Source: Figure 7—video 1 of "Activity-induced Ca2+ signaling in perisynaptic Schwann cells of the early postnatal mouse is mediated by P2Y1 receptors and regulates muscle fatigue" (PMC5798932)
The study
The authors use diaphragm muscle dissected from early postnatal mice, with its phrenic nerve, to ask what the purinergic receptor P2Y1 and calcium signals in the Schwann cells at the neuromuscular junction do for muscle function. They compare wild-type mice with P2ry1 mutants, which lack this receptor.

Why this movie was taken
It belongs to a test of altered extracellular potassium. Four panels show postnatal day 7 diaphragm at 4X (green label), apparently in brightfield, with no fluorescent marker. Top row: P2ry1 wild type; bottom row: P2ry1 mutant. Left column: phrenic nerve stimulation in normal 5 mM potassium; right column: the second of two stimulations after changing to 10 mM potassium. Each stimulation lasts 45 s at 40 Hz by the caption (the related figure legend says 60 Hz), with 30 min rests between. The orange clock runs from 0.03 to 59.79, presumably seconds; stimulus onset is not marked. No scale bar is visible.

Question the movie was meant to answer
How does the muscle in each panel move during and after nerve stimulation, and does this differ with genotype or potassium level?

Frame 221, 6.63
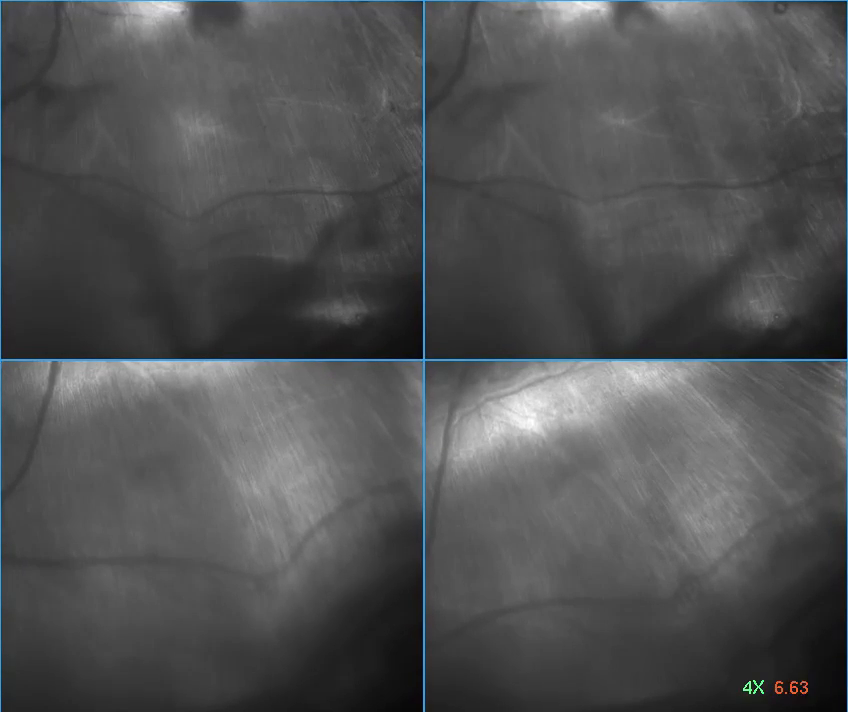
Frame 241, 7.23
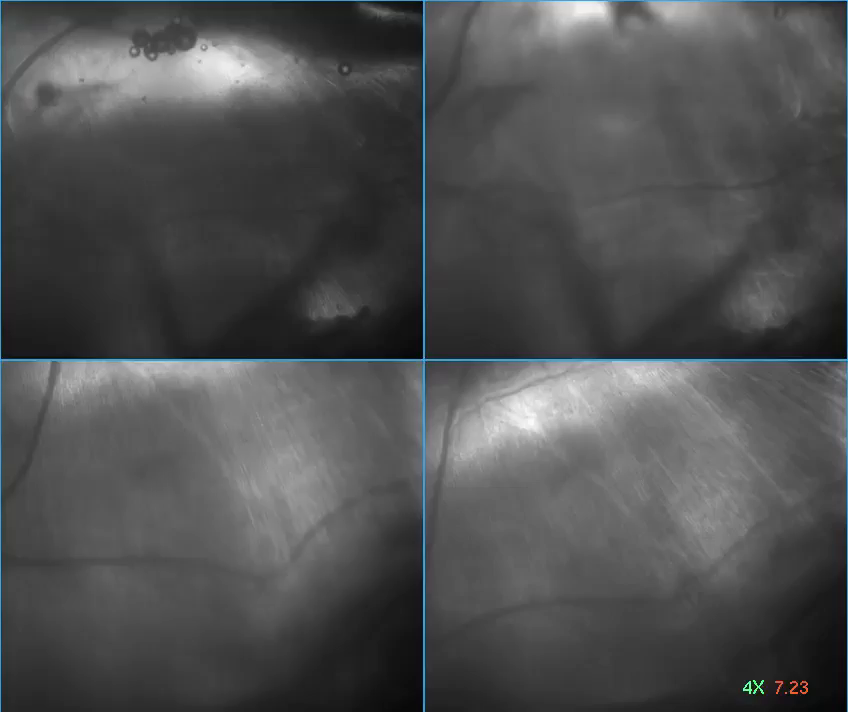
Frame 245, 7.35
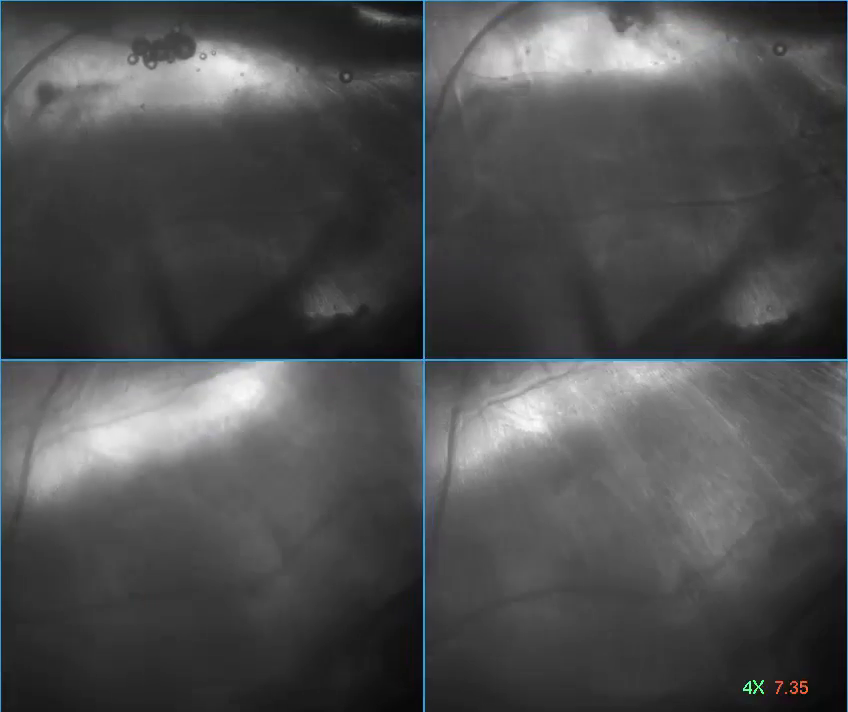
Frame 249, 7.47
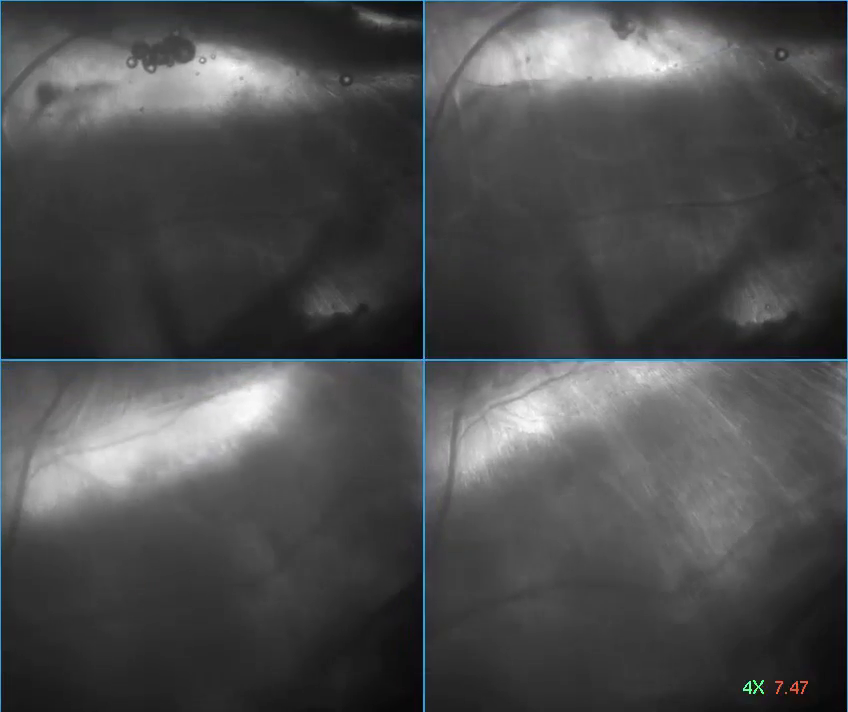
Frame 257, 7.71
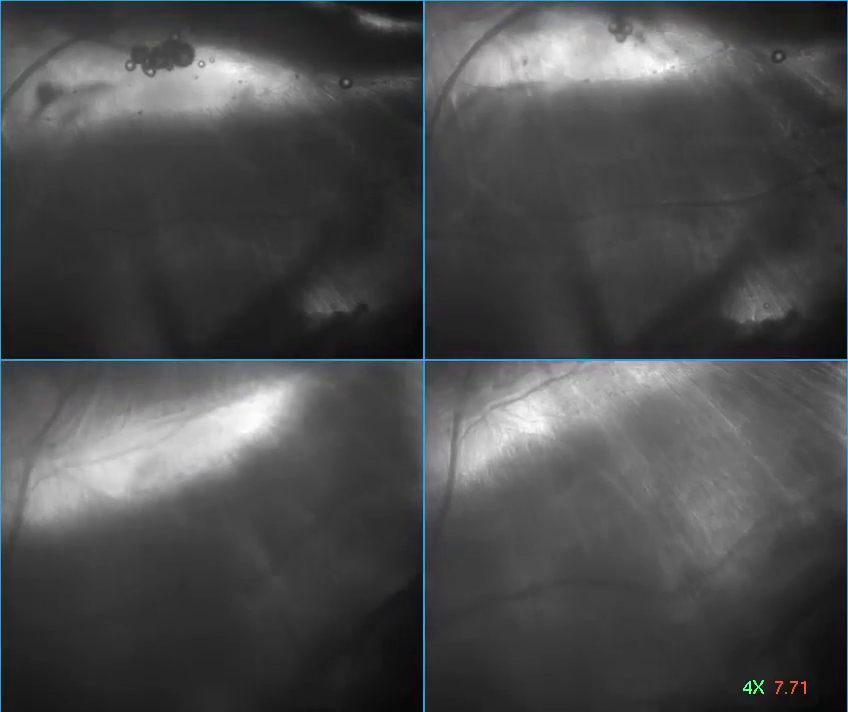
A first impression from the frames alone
Mutant muscle in 10 mM potassium is already weak at its first contraction, before slow glial signalling could act. Seen: the mutant sheet moves only slightly at onset (about a sixth of its 5 mM excursion, by the notes), while wild-type muscle in the same potassium shortens strongly. Known: Schwann-cell calcium responses through P2Y1 usually take longer than this first fraction of a second. Inference: failure of potassium handling during this train cannot explain the initial deficit. The deficit must precede the train, for example through incomplete recovery from the unseen first 10 mM train, a more depolarised resting membrane, weaker transmission, or partial nerve stimulation. This separates a history effect from fatigue within the train.

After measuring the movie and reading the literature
High potassium weakens mutant muscle from first contraction
In one filmed newborn-mouse diaphragm lacking the P2Y1 receptor, the second nerve stimulation in doubled potassium gave a weak pull from its first half second, a reduced peak that the paper already plots and quantifies in three animals per genotype.

First, what could not be tested: membrane potential before the train, direct muscle stimulation in 10 mM, and electrode position. The cause therefore stays inferred.

The observation holds in 1 of 1 mutant sheet. All sheets lie still and then move within a few frames of each other. The mutant in 10 mM potassium peaks about half a second after onset at 9.4 grey levels of change, against 35.0 at 5 mM. Between edge and nerve line it shortens 20-25 px, against 58-83 px at 5 mM, about one third. Wild type keeps about 0.61 of its 5 mM shortening on the same columns, range 0.43-0.76.

Three measurements go against the strong wording. "A sixth" is too low in the left half. Wild type in 10 mM is also reduced and exceeds the mutant by only about 1.7-fold in pixels. And the mutant deficit is graded, from 0.44 on the left to 0.12-0.16 on the right, steeper than in wild type, so incomplete nerve recruitment remains a real rival for this sheet.

The timing argument is partly right. In one wild-type preparation, glial calcium reached 20% of its rise 1.5-2.0 s after contraction (separate, aligned recordings), and the paper gives 0.8-4.3 s. The mutant peak is set earlier, so missing glial calcium evoked by this train cannot explain it (inference). But 10 mM potassium itself raises glial calcium, less in mutants, so glia may matter before the train.

The paper already reports the deficit. Peaks are 53.8% then 20.9% of the 5 mM peak in mutants, 93% then 74.2% in wild type, n=3. The unseen first train is thus published and intermediate, which fits both a deficit present from the first train in 10 mM and a carry-over. Mutant fibres depolarise more on exposure to 10 mM, in representative traces taken after several 5 mM trains. Known potassium effects on force make this plausible, though adult EDL is near normal at 10 mM. A P2Y1 blocker also lowers the second-bout muscle calcium peak at 5 mM, supporting a history effect.

The paper's model is buffering during stimulation. What is left as new is a narrow logical point: in this sheet, part of the deficit precedes within-train fatigue. Whether it sits in glia or muscle is open, since the mutant is constitutive, as the authors discuss.

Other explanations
1) Partial nerve stimulation, moved electrode, or branch failure. For: the deficit grows from left to right, 0.44 to 0.12, and convergence falls from 24 to 0 px. In Figure 7A the mutant's first 10 mM trace drops in one sharp step, which could be block, slip or loss of stimulation. Against: the left part, which does respond, is also weak (ratio about one third); group effect n=3. Contributing here 25%; sole cause 10%.
2) Pure carry-over from the first 10 mM train. For: 53.8 -> 20.9%; lower 7th-bout peak at 5 mM; P2Y1 blocker lowers second-bout muscle calcium peak in WT at 5 mM. Against: the first 10 mM train is already about half size. Sole cause 10%.
3) Residual contracture. For: edge lower at rest. Against: resting edge-to-nerve length 157-171 vs 156-181 px. About 7%.
4) Weak transmitter release. Against: normal endplate potentials in 5 mM; untested in 10 mM. About 10% as contributor.
5) Display or splice artefact. Against: zero pre-onset motion, continuous kymographs. Under 3%.

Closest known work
Nearest: PMC5798932 (opened; source), same experiment, both 10 mM trains quantified. Left as new: only the timing argument, that the deficit at onset precedes train-evoked glial calcium.
PMC8730720 (opened passages): sudden excitation-contraction failure with potassium depolarisation, adult mouse EDL, no P2ry1; near-normal force at 10 mM.
PMC10615939 (opened passages): tetanic force collapses above 7-9 mM potassium in mouse muscles.
PMC4425977 (opened passages): Na/K run-down and recovery, rat EDL.
PMC10224840 (opened; only references matched): nothing matching.
PMC4460042 (not opened; abstract): P2Y1 signalling inside muscle cells, a lead only.

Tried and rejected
Optical flow gave no output. Edge-only tracking exaggerates the deficit and fails where the rest edge lies at the frame top. Template matching failed for large contractions and was used only for the mutant 10 mM sheet. Two scripts errored and were redone. In a check, WT 10 mM line x200 mistracked the rest edge; it was replaced by 8 columns in a check. My first draft called only two WT 10 mM lines reliable and omitted x250 (27 px, 16%), which went against the genotype contrast; a check near there gave 38-45 px. Contracture as main cause was rejected.

